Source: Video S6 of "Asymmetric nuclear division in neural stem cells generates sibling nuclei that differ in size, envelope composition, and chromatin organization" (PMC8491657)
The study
The authors film neural stem cells (neuroblasts) from Drosophila larval brains through mitosis, and use drugs and genetic changes to ask how the nuclear compartment is partitioned during division and how this relates to the spindle and to cytokinesis.

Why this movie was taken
It belongs to experiments that perturb cytokinesis. The neuroblast was treated with Latrunculin A, an actin poison. It expresses CD8::GFP, which marks plasma and nuclear membranes, and Cherry::Jupiter, which marks the spindle. Left panel: CD8::GFP alone in white; right panel: merge, CD8::GFP green and Cherry::Jupiter red. A yellow outline on the left panel is not explained in the caption; it probably marks the treated cell. Neighbouring cells are also visible. There are 56 frames; the printed clock runs from 00:00:00 to 00:10:49, about 12 s per frame on average. The caption gives times in minutes and seconds relative to anaphase onset. Scale bar 5 µm.

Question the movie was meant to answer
What do the nuclear membranes and the spindle do during mitosis when actin is disrupted and cytokinesis is perturbed?

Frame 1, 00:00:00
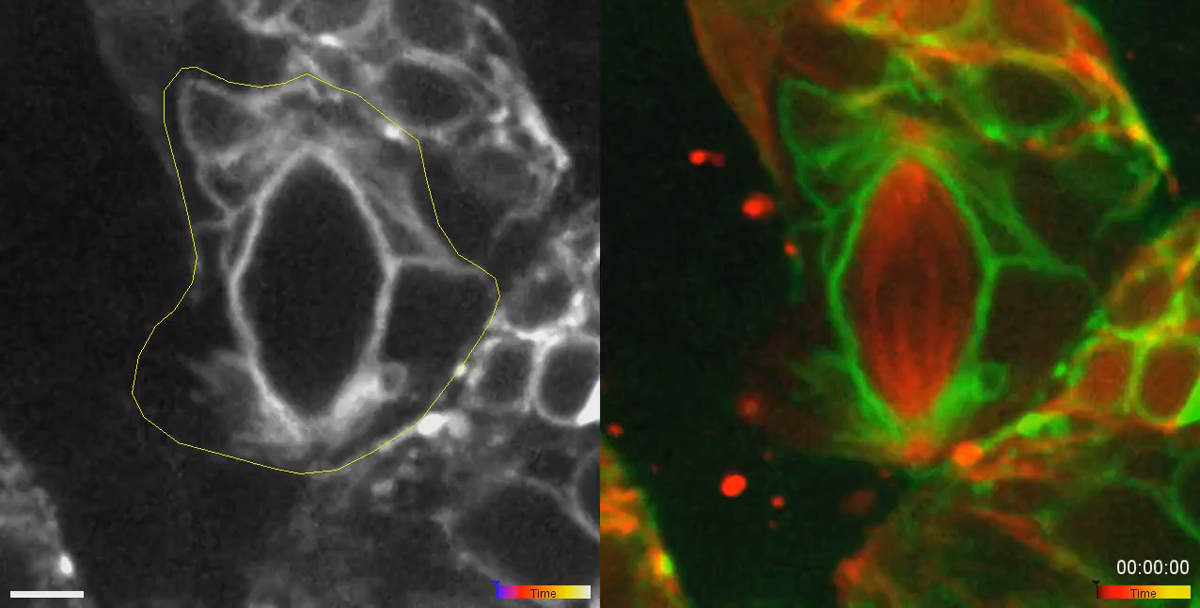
The outlined neuroblast is in mitosis, with a bipolar spindle enclosed by a continuous-looking membrane envelope. Cherry::Jupiter, a microtubule-associated protein, shows fibres converging on two poles. CD8::GFP lines the spindle's flanks and thickens into membrane folds near both poles, where microtubule signal extends beyond the envelope, probably at the centrosomes. The dim central region of the spindle is probably where the unlabelled chromosomes sit, so metaphase or very early anaphase is plausible; no separated chromosome masses are evident.

Fly neuroblasts are known to keep a membrane-bounded spindle region through mitosis, built from remnants of the nuclear envelope and ER, although it becomes permeable. Normally the actin cortex rounds the cell, and after anaphase an actomyosin ring cleaves it asymmetrically into a large neuroblast and a small ganglion mother cell.

Latrunculin A sequesters actin monomers, so filaments are lost and the ring should fail. The irregular, lobed outline fits a weakened cortex, though neighbours could also shape it. Membrane sheets run from the envelope into the surrounding cytoplasm, which the spindle signal largely leaves dark.

The test is whether this envelope can elongate, narrow and divide with the spindle without a furrow, or whether splitting the nuclear compartment depends on cytokinesis.

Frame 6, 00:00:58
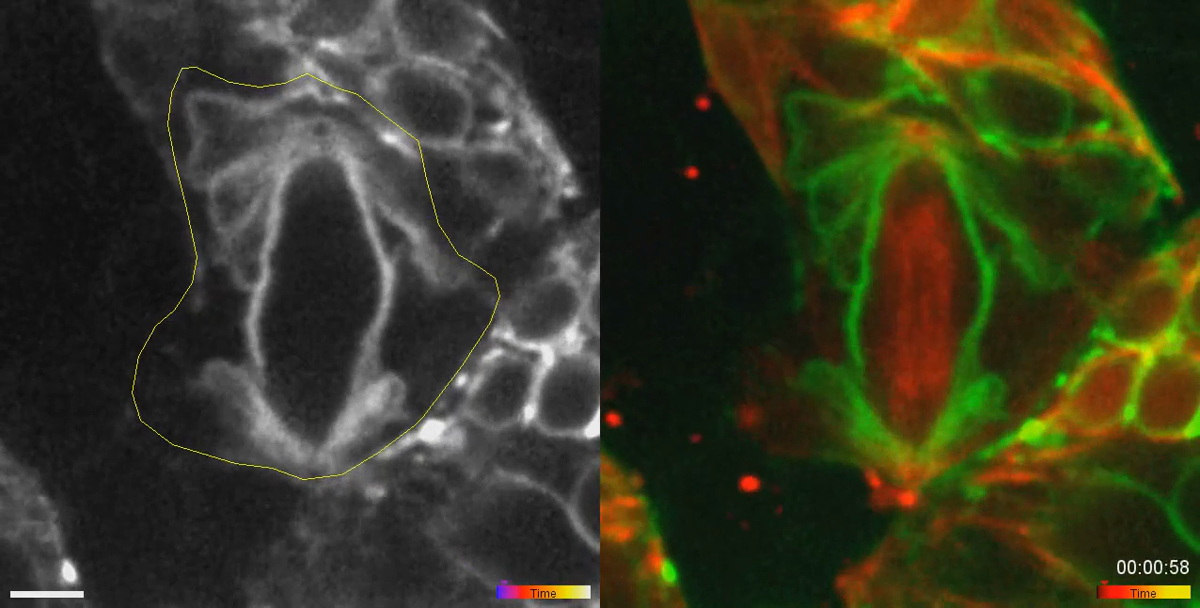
The neuroblast has moved into anaphase, and its spindle is remodelling without any visible furrow. Cherry::Jupiter fibres thin from a broad lens into a narrow column, the dim equatorial region fills with lengthwise bundles, and signal fades near the poles. This fits sister chromatids moving poleward as kinetochore fibres shorten, leaving antiparallel microtubules to form a central spindle, though the chromosomes are unlabelled. It supports the clock starting near anaphase onset.

The envelope changes with the spindle: its flanks draw inward gradually, by roughly a tenth to a fifth at the middle, and it lengthens by about 1.5 µm, mainly at the pole next to the cell's side lobe. The spindle narrows more, from about 7.5 to 4 µm, so a clear gap opens between microtubules and membrane. The envelope is therefore not simply shrink-wrapped on the fibres; elongation at limited membrane supply could slim it.

CD8::GFP stays continuous along both flanks, with thick folds still at the poles. One membrane sheet that joined the flank near the equator loses that link, possibly by leaving the focal plane. The compartment remains undivided.

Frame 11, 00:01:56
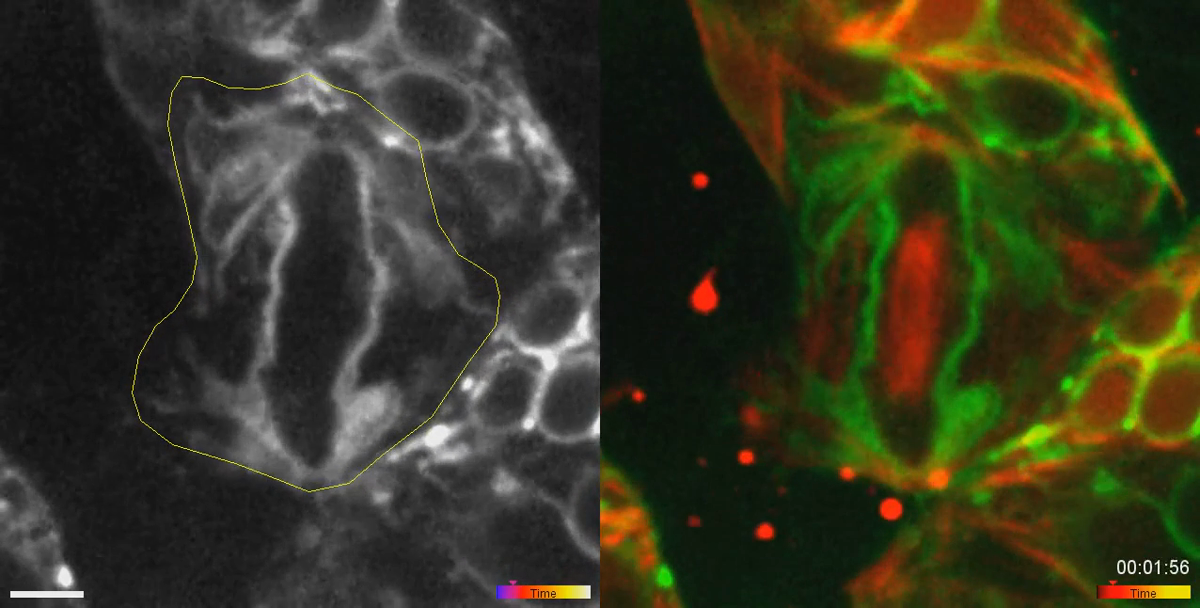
The neuroblast is in late anaphase, elongating its still undivided envelope at both ends while it consolidates a central spindle. Cherry::Jupiter draws into a narrower, brighter, somewhat shorter bundle with blunt ends, leaving dark caps at both ends of the compartment. The caps probably hold the unlabelled sister chromatids, with kinetochore fibres largely shortened away and antiparallel microtubules bundling between them.

The envelope gains another 2-3 µm in length, more than in the first minute, and loses roughly another fifth of its width along much of the midzone, to about 7 µm. It turns from a lens into an irregular tube: the pole next to the side lobe stays tapered, the other becomes blunt, and shallow inward kinks appear where each cap meets the midzone. Elongation could account for much of the slimming, but the flanks also become wavy, and evenly stretched membrane should stay smooth, so local anchoring or slack probably contributes.

Microtubule signal rises outside the flanks, as fibres along one side and a fan at the equatorial corner of the other, perhaps astral microtubules that could press on or anchor the membrane. No cleavage furrow is visible, so this reshaping proceeds without one.

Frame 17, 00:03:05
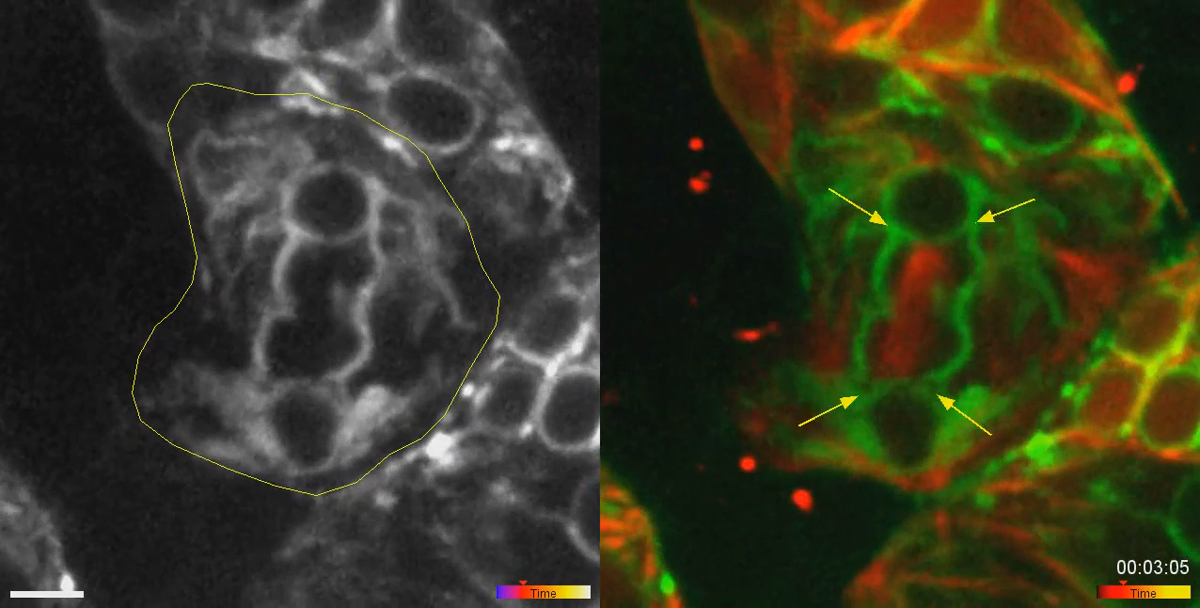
The neuroblast is now sealing off two daughter nuclei, so a single spindle compartment becomes three without a visible cleavage furrow. New CD8::GFP membrane crosses the inner face of each polar cap, where the arrows point: it is faint at the tapered end by about 2:19, evident at the blunter end by 2:30, and clear at both by about 2:50. The caps round up and exclude Cherry::Jupiter, which supports their holding chromatin. Membrane probably spreads from the flanks over the chromosomes' spindle-facing side, as reported in other Drosophila cells, where closure runs from the nuclear poles toward the midcell [PMC8129912], though fusion of smaller pieces in place is possible.

The partition falls at both ends of the central spindle, not at the equator, leaving the bundle in a membrane-lined middle compartment. This bundle shortens by roughly a fifth to a quarter and dims, probably as microtubules depolymerise. The midzone stops narrowing and its flanks bulge and buckle, so equatorial pinching cannot explain this separation.

Microtubules outside the envelope, along one flank and in a fan at the opposite equatorial corner, are strong while the bundle fades. They may be astral fibres reaching the equatorial cortex, yet no furrow answers them. Nuclear partition here appears independent of cytokinesis.

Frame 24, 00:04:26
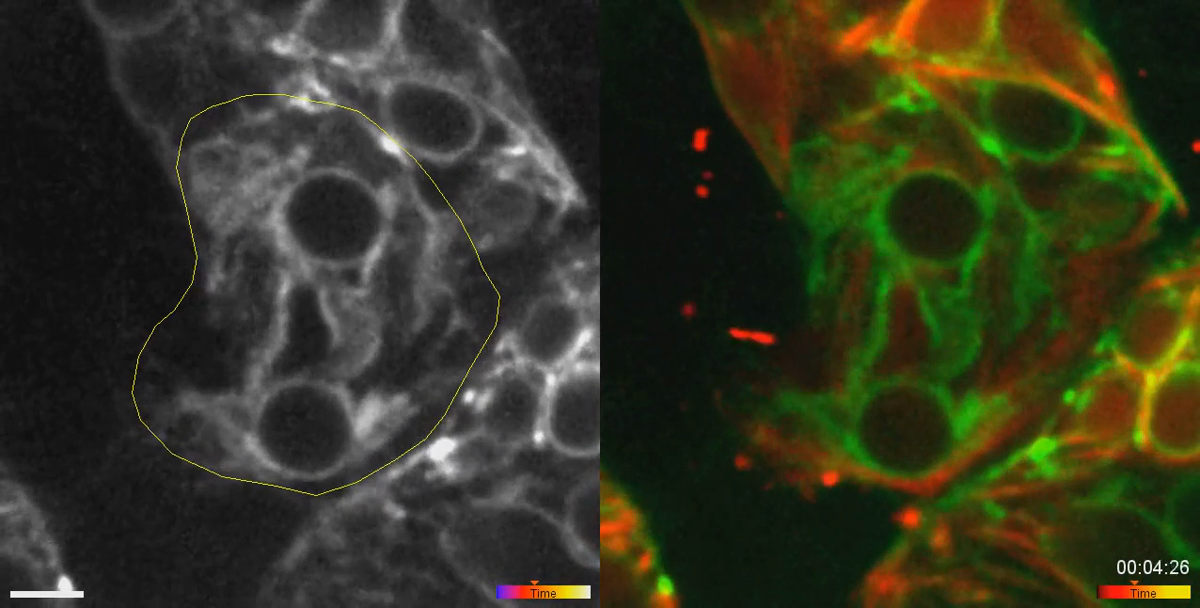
The two daughter nuclei are now expanding as closed compartments, while the membrane-bound middle compartment between them collapses. Both start at nearly the same size, about 5 µm across, and grow in step to roughly 6.5 µm; the one at the tapered end only differs in shape and rounds up during this interval. Nuclear import and chromatin decondensation probably drive the growth, with membrane supplied from the ER-like folds still crowded around each nucleus. Cherry::Jupiter stays largely out of both, so their envelopes separate them from the spindle region.

In the middle compartment, the Cherry::Jupiter bundle fades to a weak haze, fitting central spindle disassembly. The flanks first fold sharply just below the blunt-end nucleus, which moves inward by about 1 µm. By about 4:03 a CD8::GFP-filled pocket appears inside one flank, and the remaining lumen then narrows to a wedge; the membrane is probably folding inward, although a sheet tilting through the focal plane could look similar.

There is still no furrow. Sibling nuclei normally become unequal in neuroblasts; here they are equal from closure onward, which may reflect sharing one undivided cytoplasm, or a more symmetric partition of the compartment itself.

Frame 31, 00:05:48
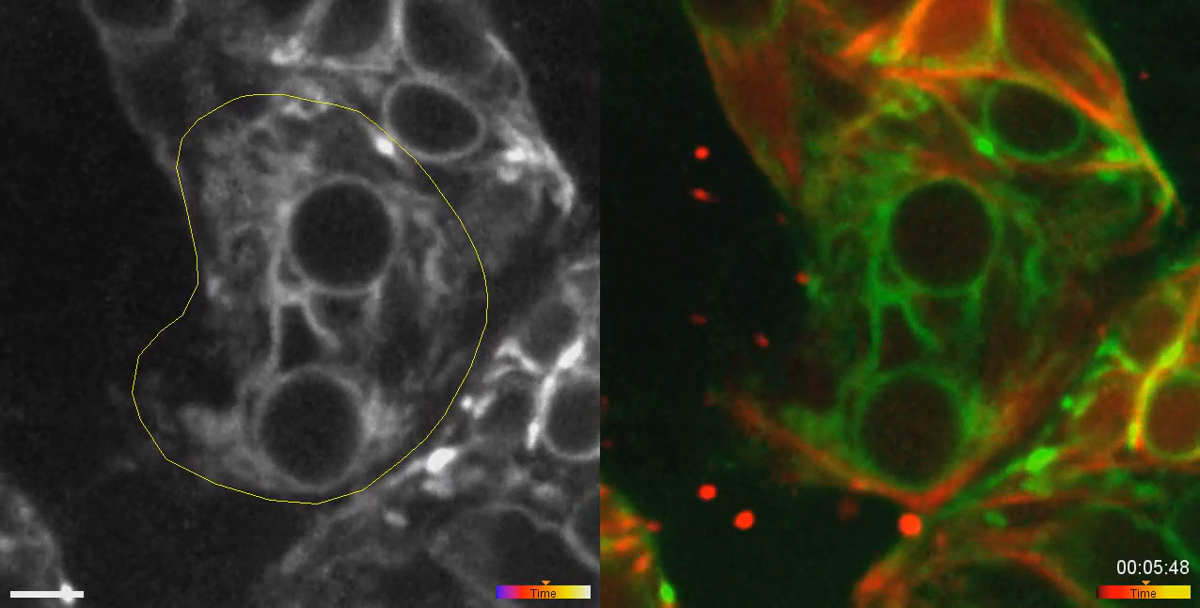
The two daughter nuclei keep growing and draw closer together, while the middle compartment between them is being dismantled. Both nuclei swell from about 6.5 to 7.5 µm and remain near-equal, probably through continued import and membrane addition. Their centres approach by roughly 1 µm, mostly because the nucleus farther from the microtubule-rich tip moves inward. Loss of the spindle bundle as a spacer could allow this, and no furrow or new plasma membrane separates them.

In the middle compartment, the CD8::GFP-filled pocket and its outer edge fade by about 5:24, leaving a strand that hangs from one nucleus and ends short of the other. That favours a tilted or disassembling sheet over the infolding I suggested. The lumen now looks open to cytoplasm in this plane, and its Cherry::Jupiter haze has nearly gone.

The thick folds beside the inward-moving nucleus loosen into a network, probably interphase ER. Microtubules cup the outer face of both nuclei, more strongly at the cell tip, where two bright arms meet at a point. Each cap may be organised by the centrosome of its former spindle pole.

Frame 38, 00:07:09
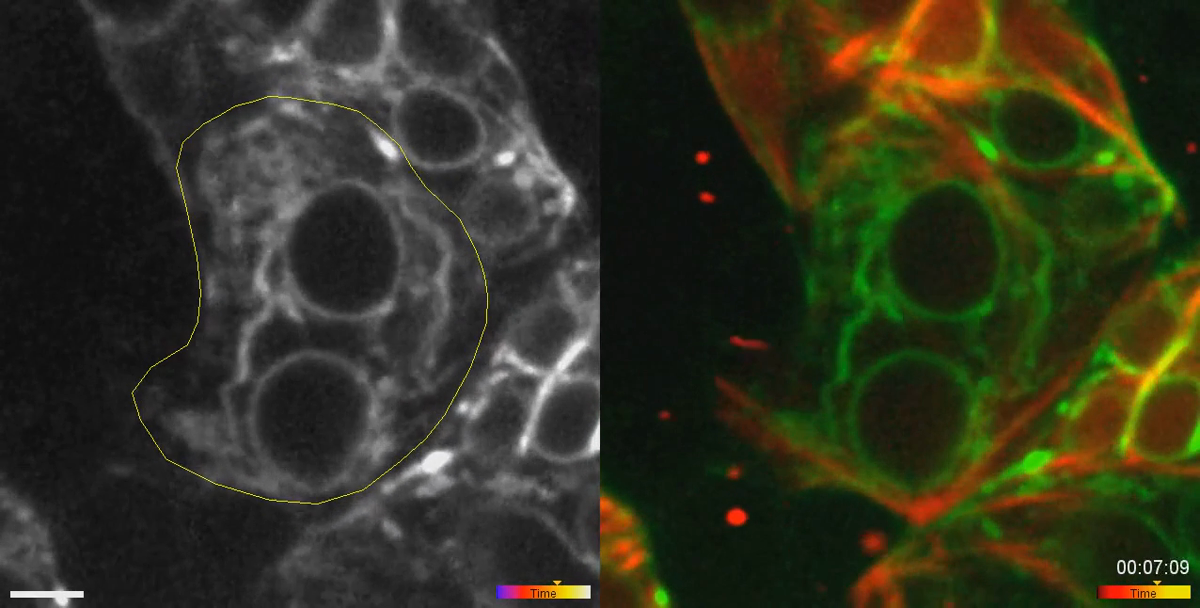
The two daughter nuclei are growing into the space left by the dismantled middle compartment. Their outer faces barely move while both inner faces advance: each nucleus becomes about 7.5-8 µm wide and 9 µm long, and the gap between them roughly halves, from about 5 to just over 2 µm. So the approach here reflects inward-directed swelling more than whole nuclei being moved. Import and membrane addition probably drive it, with packed ER and the microtubules cupping both outer faces perhaps resisting outward growth.

The hanging CD8::GFP strand shortens to a stub on one nucleus by about 6:34, supporting disassembly or retraction over infolding, though it may partly leave the plane. One former flank persists as a sheet, kinking as the gap shortens and running beside the other nucleus, separate from its envelope. On the opposite side, a membrane fragment that lay outside the old flank lengthens into an arc beside the first nucleus, with microtubules sweeping along it.

No Cherry::Jupiter bundle or plasma membrane separates the nuclei, so the cell appears to remain binucleate. The marked outline steps inward by 2-3 µm in a notch beside the side lobe, on one side only and well short of the nuclei. That may be lobe retraction rather than a furrow, and the cell edge is poorly labelled there.

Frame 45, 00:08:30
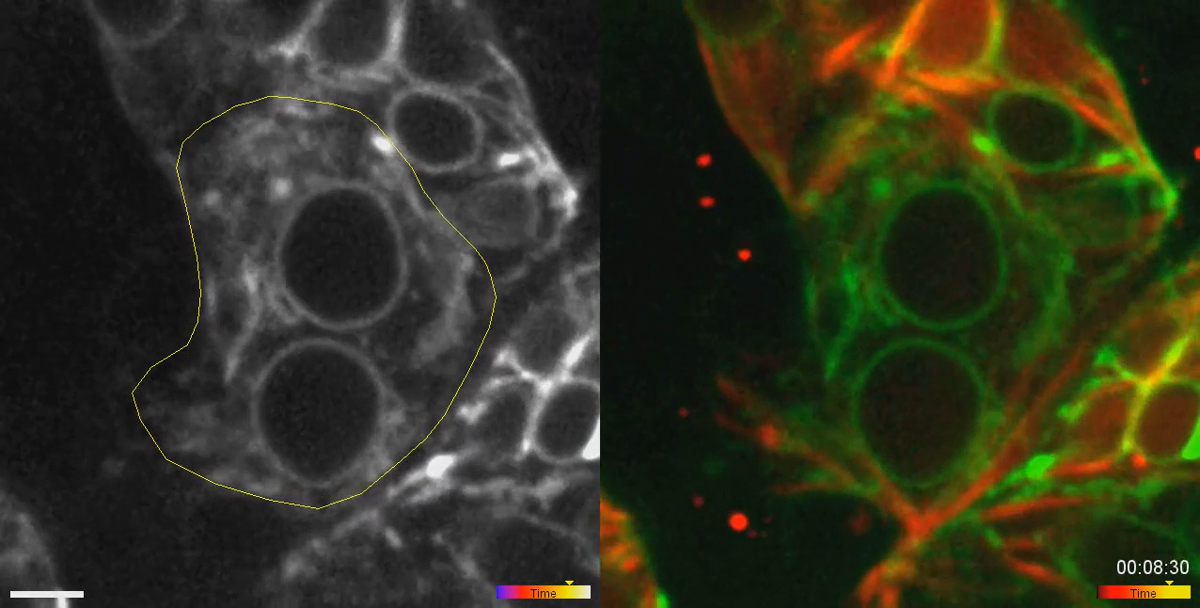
The two daughter nuclei keep swelling into the narrowing space between them, and the last organised envelope of the spindle region has lost its hold on one of them. Each nucleus reaches roughly 8.5 µm wide and nearly 10 µm long. Their outer faces stay almost still and the gap shrinks from just over 2 to about 1 µm, again fitting inward-directed growth. Both CD8::GFP rims remain smooth, closed and separate, so the nuclei are close but not fused.

The flank sheet that outlasted the middle compartment loses its clear link past the second nucleus by about 7:32, while a folded part stays beside the first nucleus. From about 8:07 to 8:30 a tapered strand is again visible hanging from that fold toward the second nucleus. It is probably the same sheet returning to the focal plane, though regrowth is possible, so a gap in one plane does not show that it was absorbed.

On the opposite side, the membrane arc outside the old flank broadens from a thin line into a diffuse sheet, probably ER spreading or tilting into the plane. ER of this kind could also supply the growing nuclei.

Cherry::Jupiter fibres fan from the cell tip around one nucleus and more weakly past the other, probably an interphase array, though some may belong to neighbours. No furrow passes between the nuclei.

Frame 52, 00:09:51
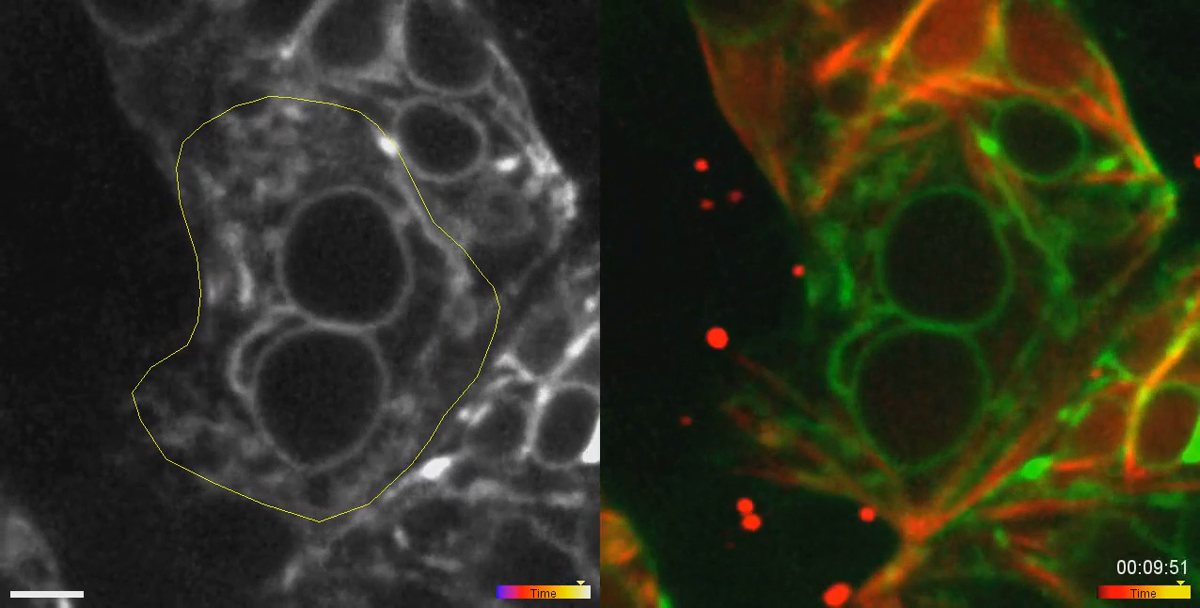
The two daughter nuclei come into contact, and then the nucleus nearest the microtubule-rich tip moves as a whole. Inner faces close the gap by about 9:05, when the two rims can no longer be told apart at the contact. Afterwards the outer face of the tip-side nucleus retreats from the tip by about 1 µm while the other nucleus stays nearly in place, so the pair is pressed together. Both nuclei still widen slightly, to about 9 µm. Microtubules pushing from the tip or cytoplasmic flow could drive the shift, though some tilt through the focal plane is possible. Membrane still divides the two lumens, so they touch without visible fusion.

The tapered CD8::GFP strand left from the old flank joins the first nucleus's inner face by 8:53 and arches over the second by 9:05. It then curls along that nucleus's side until its end meets the rim, enclosing a thin crescent of cytoplasm. It is probably an ER-like sheet, caught as the nuclei met. No furrow separates them.

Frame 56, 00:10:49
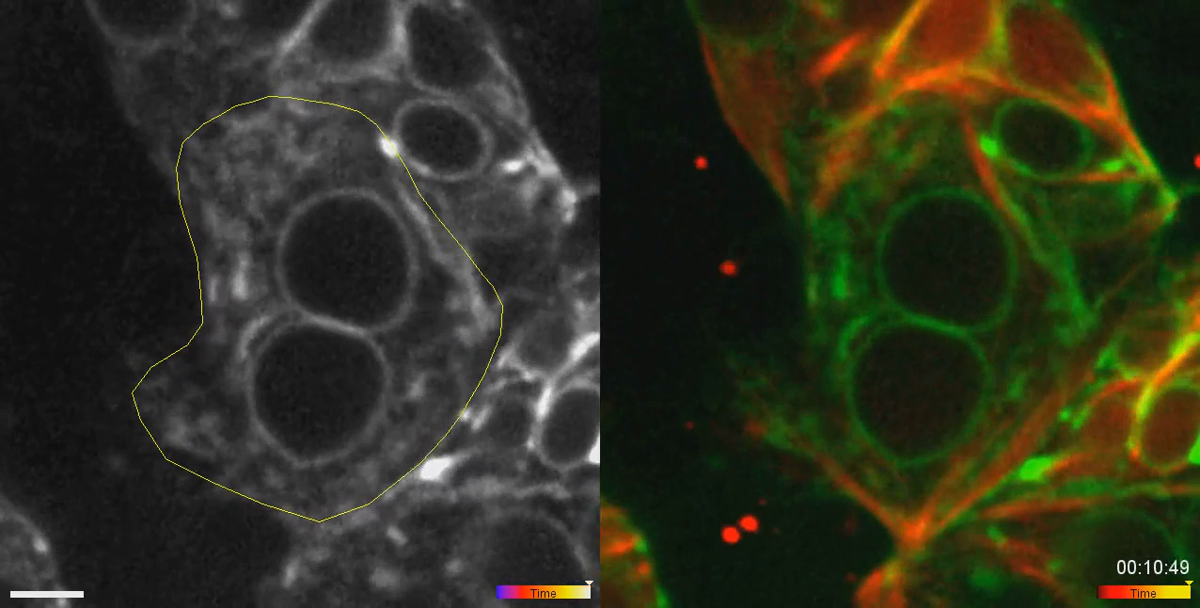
The two daughter nuclei now press against each other as separate closed compartments, and the cell ends the movie binucleate. Both have nearly stopped growing, at about 9-9.5 µm wide. Their shared CD8::GFP boundary straightens and reads about 1.5 times brighter than the free rims, fitting two nuclear envelopes flattened together, perhaps with the trapped sheet between them. It stays unbroken, so there is contact without visible fusion.

The curled sheet left from the old spindle envelope settles toward the second nucleus: the crescent of cytoplasm narrows to roughly half, and the sheet's far end fades. It is probably being absorbed into ER or the nuclear envelope, though it may partly leave the plane. At the cell tip, the Cherry::Jupiter fan toward the lobe thins, while a strong bundle persists along the opposite side, probably interphase microtubules reorganising.

No furrow passed between the nuclei at any point; the cell's outline keeps only a one-sided notch beside the lobe. In this cell, the spindle compartment was partitioned by membrane closing beside each chromatin mass, without visible cytokinesis, although residual actin cannot be excluded here and parts of the cell edge carry too little CD8::GFP to follow.

